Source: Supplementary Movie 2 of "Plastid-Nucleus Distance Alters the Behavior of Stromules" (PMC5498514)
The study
The authors examine plastids, their stromules (thin stroma-filled tubes that can extend from the plastid body) and the nucleus in upper epidermis cells of Arabidopsis thaliana rosette leaves, using still images and time-lapse movies of living, unchallenged tissue.

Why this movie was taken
Still images cannot show how stromules arise or change, so leaf pieces were filmed by confocal microscopy. The plant is wild type transformed with a double-marker construct. Green is FNRtp:eGFP, which fills the plastid stroma, so stromules are also green; red is H2B:mCherry in the nucleus; blue is chlorophyll fluorescence. Larger, round blue signals are plastids of the underlying mesophyll. Each frame is a maximum intensity projection of a z-stack, so overlapping signals may lie at different depths. Frames are 3 min apart; the printed clock (h:min) runs from 00:00 to 01:42. Scale bar 5 µm.

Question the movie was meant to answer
How do the positions of the nucleus and nearby plastids, and the presence, length and direction of any stromules, change over time, and are these changes related?

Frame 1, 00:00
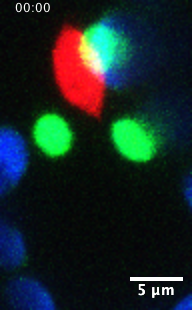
An upper epidermis cell of an Arabidopsis leaf keeps its nucleus and its small plastids in a thin layer of cytoplasm pressed between the vacuole and the wall. In such cells, actin, myosin and streaming are known to move both organelles, while stromules, thin tubes of the plastid's double envelope filled with stroma, extend and retract along the cytoskeleton; work elsewhere implicates microtubules in extension and actin in anchoring. Stromules often reach toward nuclei, but whether they pull, tether or just follow is unsettled. Filming unchallenged tissue asks whether stromule growth and direction go with movement of the nucleus or plastids.

At the start, three plastids cluster around one nucleus. The H2B-labelled nucleus is about 9 µm long and tapers at its lower end, perhaps squeezed into a narrow cytoplasmic strand. One plastid overlaps its upper flank, though a projection cannot prove contact; two others, about 4 µm across, lie just beyond the tapered end, roughly 1 µm or more away. Their stroma, marked by FNRtp:eGFP, is held in smooth, compact bodies with no visible stromules, so this clustering does not currently depend on any resolvable tube. The chlorophyll signal coinciding with the upper plastid probably comes largely from a mesophyll chloroplast beneath.

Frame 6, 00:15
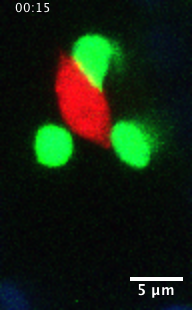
The nucleus slides down into the gap between the two lower plastids, closing the cluster without any visible stromule. It jitters and tilts nearly in place for about 9 min, then its centre advances about 2 µm and its front tip nearly 3 µm by 00:15, while the lower plastids shift at most about 1 µm. Its tip now adjoins one and its flank nearly meets the other, so this is not simply sample drift. The nucleus tapers at both ends, which fits squeezing along a thin cytoplasmic layer, probably by actin-myosin forces, though neither is labelled.

The upper plastid shifts only about 1 µm, hardly more than the lower pair, so the nucleus slides along it rather than clearly carrying it along. Its round body becomes a teardrop pressed along the nuclear flank, the point trailing in the direction the nucleus moves. That could be deformation by the nucleus, adhesion to the passing surface, or local pulling on the envelope; it is too short and broad to call a stromule.

The chlorophyll signal over this plastid has gone while its stroma stays bright, supporting a mesophyll source, lost probably through a shift in focus.

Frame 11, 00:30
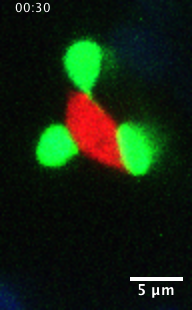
The nucleus is pushed deeper between the lower plastids, and the upper plastid now probably holds a thin stromule along its flank. Its advance is not steady: it moves about 2-2.5 µm by 00:21, slips back more than 1 µm by 00:27, then advances again, as if opposing forces, perhaps actin-myosin and elastic tethers, compete.

The upper plastid shifts less than 1 µm, but its pointed end narrows to a neck at the nuclear tip. From 00:18 a faint FNRtp:eGFP thread or patch, roughly 1.5-3 µm long, recurs beyond that point along the nuclear edge. When the nucleus slips back, the plastid overlaps it broadly; when it advances, the neck reappears. This suggests that the nucleus draws out an attached envelope, though a stromule could equally be pulling.

The lower plastids flatten against the nucleus, and the left one's point turns upward during the retreat and downward after the advance, consistent with adhesion or local squeezing.

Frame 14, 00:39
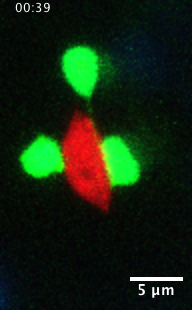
The nucleus breaks forward through the pair of lower plastids, and the thread it leaves spanning the gap to the upper plastid strengthens the case for a thin stromule. It first slips back 1-1.5 µm by 00:33, re-advances by 00:36, then moves 2-3.5 µm in the last 3 min. The dark H2B-poor spot inside, probably the nucleolus, travels with it, so the whole nucleus moves and swings rather than only stretching.

The upper plastid shifts only about 0.5 µm. Its neck disappears during the retreat and returns on advance, and now faint FNRtp:eGFP signal crosses roughly 1 µm of open space and seems to continue along the nuclear edge. A trailing, attached envelope drawn out by the nucleus fits best, though active stromule extension along the cytoskeleton remains possible.

Both lower plastids move about 1.7 µm the same way, pressed against the nuclear flanks. The left one's corner points along the nuclear path, as if adhesion or streaming drags them while the nucleus overtakes them.

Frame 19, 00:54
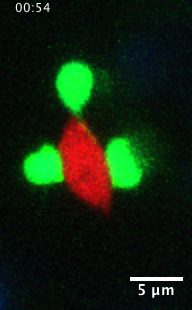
The nucleus is still shuttling between the lower plastids, so its breakthrough at 00:39 was temporary. It and its nucleolus slip back about 2 µm by 00:42 and linger there until 00:51, then move forward 2-3 µm within 3 min, ending close to the 00:39 position. Such fast reversals fit shifting actin-myosin forces opposed by elastic tethers, though neither is labelled.

The upper plastid instead creeps about 1.5 µm toward the nucleus, even while the nucleus backs into it and blunts its neck. A pushing nucleus alone would not do this; tension in the stromule or streaming could. When the nucleus advances, the neck sharpens and the FNRtp:eGFP thread again follows the nuclear edge for roughly 2 µm, suggesting that the attachment persists.

The lower plastids barely travel, but the left one's nuclear-side corner points backward during the retreat and forward again after the advance. This repeated reversal favours adhesion or drag over simple squeezing.

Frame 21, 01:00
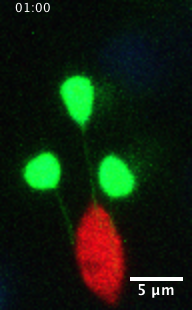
The nucleus now escapes the cluster, and stromules from all three plastids lengthen behind it. It travels about 8.5 µm in 6 min, the fastest run so far, while the plastid bodies move only about 0.5-1.5 µm. The upper plastid's stromule is now unmistakable, growing from roughly 3.5 µm of exposed tube at 00:57 to about 7.5 µm and continuing over the trailing nuclear tip. The left plastid's backward-pulled corner becomes a short, broad projection, then a thin stromule of about 5 µm. The right plastid draws out a third, very thin tube along the other nuclear flank, from roughly 3 to 7 µm. All three ends keep nearly the same place on the nucleus: the upper near its trailing tip, the left beside its middle, the right nearer its front.

Because these tubes trail the nucleus, they cannot be pulling it forward. The simplest reading is that envelope attached at or near the nucleus is drawn out while the plastid bodies resist, though extension along shared cytoskeletal tracks remains possible. The lower plastids round up once the nucleus leaves their sides, so their flattening needed close contact.

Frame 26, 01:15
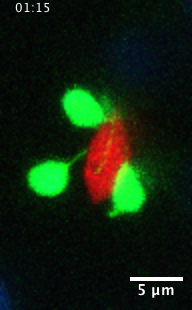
The nucleus reverses and runs back almost 9 µm into the cluster, pausing around 01:06-01:09, while the plastid bodies shift only about 1-1.7 µm. All three stromules at first shorten and brighten with the return, as slackening attached tubes should; then they part ways.

The left plastid gives the clearest evidence of attachment. Its thin, backward-stretched stromule shortens and thickens, collapses to a broad corner as the nucleus passes, then re-forms on the other side by 01:15, ending at roughly the same part of the nuclear flank as before. Active extension would have to change direction in step with the nucleus; drawing-out of attached envelope is simpler.

The upper stromule's end stays near the trailing nuclear tip until 01:09. From then on it barely moves in the cell, while the nucleus slides about 5 µm past it, so the tube lies across the nucleus, bunched near its tip at 01:12. Its link has probably slipped or let go. Stromule recoil may have helped start the return, but cannot explain travel past the left plastid.

The right stromule also keeps close to its place on the nuclear flank until about 01:09, shrinking from roughly 7 to 2 µm. By 01:15 it is a stub left nearly 2 µm from the nucleus, so that contact too was probably lost.

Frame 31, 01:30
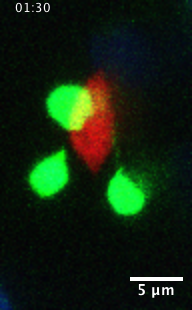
The nucleus retreats past the upper plastid, and the left plastid's stromule probably loses its attachment. The nucleus backs off about 4 µm by 01:21, returns about 3 µm by 01:24, then retreats another 2 µm, while the plastid bodies move little.

The left stromule's end follows the nuclear flank until 01:18. By 01:21 the nucleus has receded almost 2 µm further, yet the tube has not lengthened; it is thicker, and its end has stayed put beside the upper plastid, which suggests that the link slipped or let go, unless it passed to that plastid. It collapses to a beak by 01:24 and is not drawn out again: at 01:30 the nucleus is nearly as far from the left plastid as at 01:18, but the stromule has not returned. The link therefore seems breakable.

The right plastid loses its downward stub by 01:18 and points toward the nucleus instead. A faint thread spans the gap at 01:21, shows clearly along the nuclear edge as a tube of about 3 µm when the nucleus comes closer, and dims as it lengthens to about 4 µm, consistent with stretching of a newly drawn stromule.

The upper plastid spreads into a broad wedge across the nucleus from 01:18 to 01:27, as if its envelope is drawn along the nuclear surface, and rounds up only by 01:30; its thin tube is no longer resolved.

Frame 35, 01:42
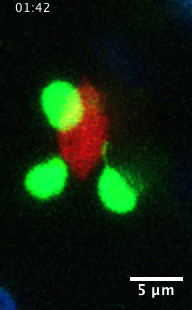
The nucleus settles back toward the lower plastids, and the right plastid's stromule now behaves as if its tip is linked to the nucleus. The nucleus hovers and backs off slightly until 01:36, then advances about 1.5 µm, partly shared with the left plastid.

The FNRtp:eGFP thread is brighter and slightly kinked at 01:33 and ends in a small bulb at 01:36, beside the nuclear flank. From then on its end stays about 4 µm from the nuclear tip, while the tube shortens from roughly 3 to 2.5 µm and brightens by 01:42. Over the last 3 min the nucleus barely moves; the plastid's pointed end moves nearly 1 µm toward it and accounts for most of the shortening, so stromule tension may be drawing in the plastid, or the tube may be merging into its body. In tobacco epidermis, stromules can likewise lead movement of the chloroplast body (PMC5815851).

The left plastid's beak sharpens as the nucleus backs off at 01:36 and has blunted after its return at 01:42, so some adhesion may remain there or have formed anew. Reversible attachment, with tubes stretched by nuclear movement, still fits best; active cytoskeletal extension is not excluded.

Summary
In this epidermal cell, a nucleus shuttles among three plastids for 102 min, and thin stroma-filled stromules appear mainly as it moves past or away from them. At 00:00 the plastids are compact. By 00:15-00:30 the nucleus has squeezed between the lower pair, and the upper plastid narrows to a neck that continues as a thin thread along the nuclear flank. After several reversals (to 00:54), the nucleus runs about 8.5 µm out of the cluster by 01:00, and trailing stromules of about 5-10 µm are drawn from all three plastids while the bodies move little. As it returns, all three shorten and brighten; by 01:15 the left stromule has re-formed in the opposite direction, while the upper and right ones no longer follow. The left stromule slips or lets go at 01:21 and collapses by 01:24, while the right plastid replaces a stub with a stromule along the nuclear flank (01:21-01:42). Actin-myosin probably drives the nucleus, with plastid envelope attached reversibly at or near it resisting and stretching, but neither cytoskeleton nor attachment was labelled.

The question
Partly answered. The changes are clearly related in time: stromule length and direction follow nuclear displacement more closely than plastid displacement. The best evidence is the escape (00:54-01:00), when three stromules lengthen behind the nucleus with their ends nearly fixed in place on it, and the return (01:00-01:15), when the left stromule collapses and re-forms pointing the other way. Trailing stromules cannot have pulled the nucleus forward on that run. In light-avoidance responses nuclei are reported to depend on attached chloroplasts for movement (PMC7209948); here the plastid bodies stay behind, so they do not lead this run. The coupling is not absolute: the nucleus moves before 00:15 without visible stromules, the upper stromule's end stays put after 01:09 while the nucleus passes it, the right one is left as a stub at 01:15, and the left one is not redrawn by 01:30. Cause remains open, because projections cannot prove contact and this is one nucleus, sampled every 3 min.

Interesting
First, each stromule's end keeps nearly the same place on the nucleus for several frames, the left one through a full reversal, and then stops following: the upper after 01:09, the right by 01:15, the left by 01:21. This could mean discrete, breakable membrane contacts, direct or through the endoplasmic reticulum, whose contacts with plastids are linked to stromule behaviour elsewhere (PMC10726010); I am moderately confident. Nuclear-envelope, plastid-envelope and reticulum markers, imaged faster in three dimensions, would test it, as would laser-cutting the tube and watching for recoil.

Second, the plastid bodies hold position while the nucleus runs 8-9 µm, suggesting they are anchored more firmly than the nucleus. Confidence is moderate, since drag or confinement could also hold them, and in a companion movie of another nucleus most plastids end up travelling with it while one stays behind. Actin or microtubule markers, with latrunculin or oryzalin, could separate these.

Third, all three stromules brighten as they shorten after 01:00, and the right one does so again by 01:42. Stroma may be retained as a slack tube widens, rather than draining at once into the body. Confidence is low to moderate because focus and overlap affect brightness; photobleaching recovery with a separate envelope marker would test it.

